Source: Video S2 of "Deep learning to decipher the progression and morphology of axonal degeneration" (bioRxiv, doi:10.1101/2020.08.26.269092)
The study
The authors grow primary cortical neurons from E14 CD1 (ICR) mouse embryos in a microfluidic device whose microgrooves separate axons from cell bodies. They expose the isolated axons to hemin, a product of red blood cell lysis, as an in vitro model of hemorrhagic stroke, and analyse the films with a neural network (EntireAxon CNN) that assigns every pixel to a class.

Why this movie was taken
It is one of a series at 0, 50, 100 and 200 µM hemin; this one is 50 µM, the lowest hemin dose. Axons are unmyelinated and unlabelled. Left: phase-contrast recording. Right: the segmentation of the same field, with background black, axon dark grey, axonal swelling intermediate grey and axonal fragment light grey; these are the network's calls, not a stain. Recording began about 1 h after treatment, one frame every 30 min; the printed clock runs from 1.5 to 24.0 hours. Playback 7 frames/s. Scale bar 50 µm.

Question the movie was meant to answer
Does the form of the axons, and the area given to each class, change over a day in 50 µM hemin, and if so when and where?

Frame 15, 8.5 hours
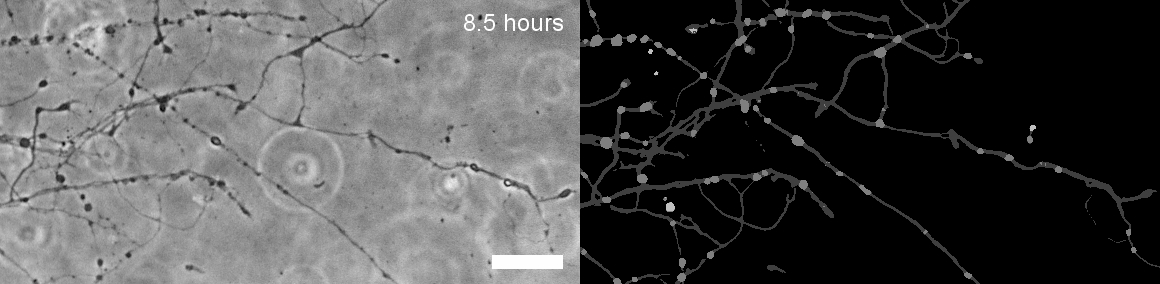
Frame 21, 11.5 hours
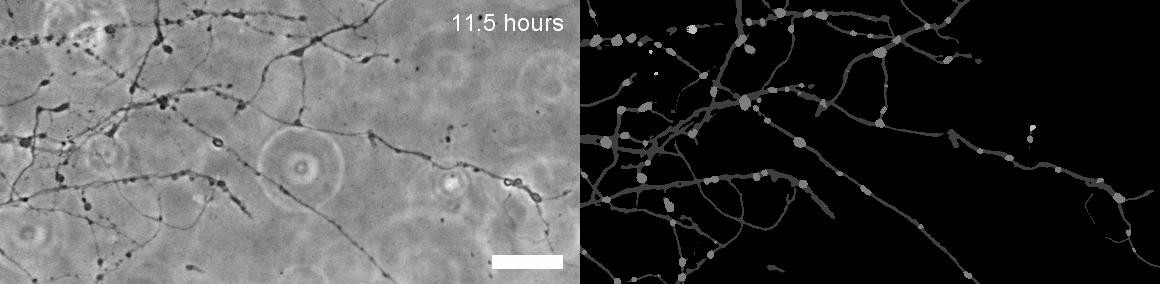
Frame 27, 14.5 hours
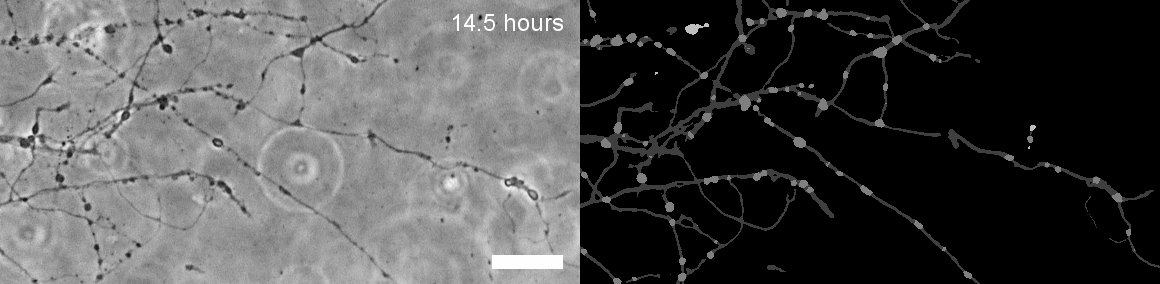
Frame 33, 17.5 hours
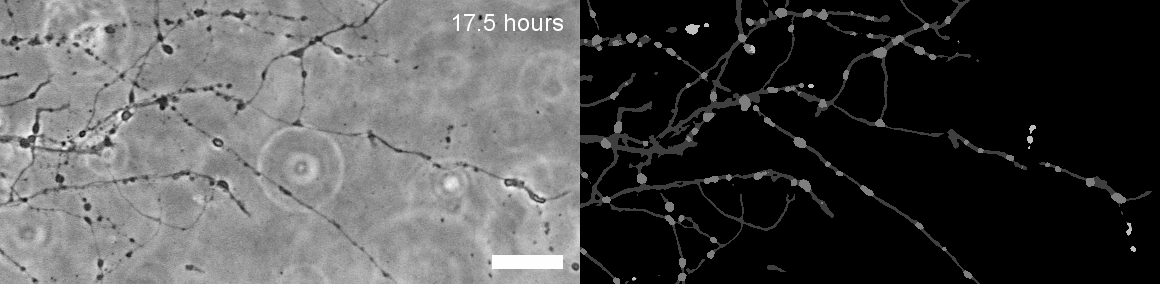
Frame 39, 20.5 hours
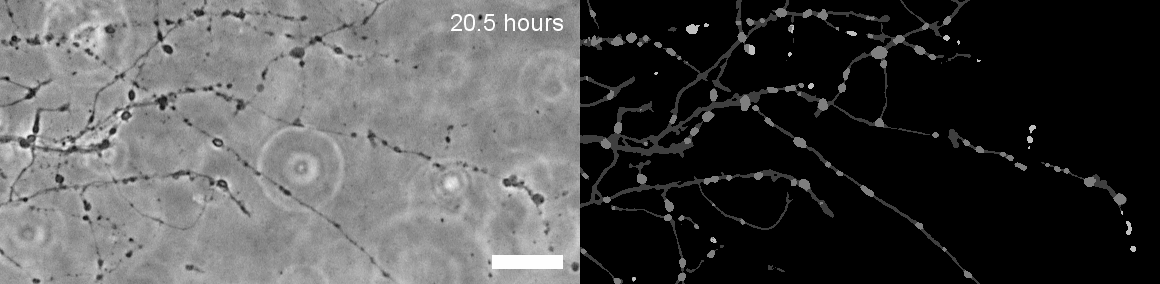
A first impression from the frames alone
A slender neurite fades almost to nothing, then returns as a continuous process along the same path. Seen: the neurite is continuous at 1.5 h, becomes intermittent after about 4 h and is barely traceable from 8.5 to 15.0 h. Only short dashes show near the crossing from 13.0 h. At 15.5 h a continuous line again follows the old bends, and it is darker by 18.5 h, while the diagonal axon it crosses stays beaded. Inference: a reading of about 40 to 55 µm returning in one 30 min step is faster than the roughly 20 µm/h growth cone advance elsewhere in this film, so refilling of a surviving thin membrane tube fits better than ordinary regrowth. If so, a process that looks lost in phase contrast can still be alive, and loss of an axon call is not proof of degeneration. A focus change or a second neurite growing along the remnant could also explain it.

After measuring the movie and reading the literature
A faded thin nerve fibre darkens again
In one film of nerve fibres under a low dose of a blood-breakdown product, one very thin fibre fades to about half its contrast, is never seen to vanish fully, and darkens again over several hours along its old path; an untreated control fibre does something similar, there with a visible growing tip.

What cannot be tested comes first: without a membrane label, z-stack or fast imaging, the film cannot show whether the faint strand was a living tube, nor what thickened it. The evidence is one neurite in one hemin field.

In this film of cortical axons in 50 µM hemin a slender neurite crosses a beading axon and runs down to a bundle. The first reader saw it fade almost to nothing and return in one half-hour step, and proposed that a surviving tube was refilled.

The fade and return are real, but milder and slower. Contrast below the crossing falls from 22 to 11-14 grey levels; empty paths read 2-5.5 and no reference neurite fades with it. Averaging frames 12-22 leaves a faint line on the same bends. The network, which assigns each pixel a class, still calls at least 0.44 of the lower path axon.

Darkening starts just below the crossing at 13.0 h and rises until about 19.5 h, ending 1.7 times darker than at the start. The axon call has recovered to 0.94 by 15.0 h, before the supposed jump. That jump is partly image sharpness: frame 29 is sharper and noisier and all five references rise. A top-down order is measured over only the first 14 µm; further down it is scattered.

A vigorous axon had reached the neurite's upper part early on, and its own branch pales as the old path darkens. Supply from that junction is the likeliest reading, either a second process or slow refilling. Against it, no advancing tip is seen below the crossing, and late beads travel upward.

The untreated control, Video S1, gives one further case. A shaft fades from about 30 to 11-14 while its tip still advances; later a growth-cone-like tip runs back along it and thickens it, up to 37 µm in 30 min. Fading and re-thickening therefore do not require hemin, and the speed argument fails. In 200 µM hemin, 0 of 4 thin paths regained the axon call, at contrast almost as low as this trough. Faintness alone does not tell a living strand from a remnant.

The figures, passages and supplement opened do not report the event; Figs 1-3, 5 and 8 were not opened. Waves that widen a shaft, and axons joining other shafts, are known. I rate this a new case of a known kind. Membrane label with one-minute imaging would separate the two remaining readings.

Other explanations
1. Fast refilling in one 30 min step (first reader): came out against. Contrast rises over frames 24-37 and the axon call is already 0.94 at frame 28. The speed argument also fails: a tip in S1 moves along a faint shaft at 6-16 µm per 30 min in frames 34-39 and 37 µm from 39 to 40 (the advance is visible). About 1-2%; slow refilling, 35%, is counted under the best explanation.
2. Second process following the strand, about 40%: for it, the junction, the higher final contrast and the S1 case; against it, no visible tip.
3. True loss, then regrowth along debris, about 15%: against it, the residual line in averaged frames; for it, S4 remnants are almost as faint.
4. Focus, bleaching or display artefact as main cause, about 3%: references do not follow the course. It does exaggerate the 28-29 step.
5. Other, including supply from the lower end, about 5-6%: not excluded, because the lower order is scattered; the climbing bulb appears on the line only from frame 33, after darkening had begun.

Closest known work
Nearest opened: PMC4805541 (eLife 2016, passages). Growth-cone-like actin waves run along neurites at 2-3 µm/min and widen the shaft in and behind them. Same: travelling re-thickening of a thin neurite. Differs: early multipolar neurons, nearly always soma to tip, fluorescent, faster than the movements measured here.
PMC5478281 (eLife 2017, passages): growth cones are generally thought to latch onto a neighbouring shaft and move along it, and shafts zipper. Same: one process can join another. Differs: olfactory axons, no fading, no hemin.
PMC8534012 (published source, passages): same data; no such event found.
PMC7105375 (abstract only): actomyosin controls axonal expansion and contraction. Same: calibre varies. Differs: no loss and return.
Nikić et al. 2011 on reversible axon damage: seen only as a cited title, not opened; a lead.
Left as new: a single fade-and-return during hemin exposure with a partial loss of the network's axon call.

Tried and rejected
First contrast measure, with flanks at 4-6 px, was contaminated by neighbouring axons and the newcomer branch; replaced by a median-flank measure on a traced path with references. The automated fade-and-return scan found nothing at first, not even the known cases; loosened, it found S1, where some hits precede the neurite's arrival, but in Video S2 only another site near (16,101), not the target. It is not used as evidence of absence. A speed for the return was not taken, because the half-rise fits are unordered beyond 20 px and fail beyond 40 px. The S1 traced path has a short spur near 60-70 µm, so the S1 step from frame 40 to 41 is not used.

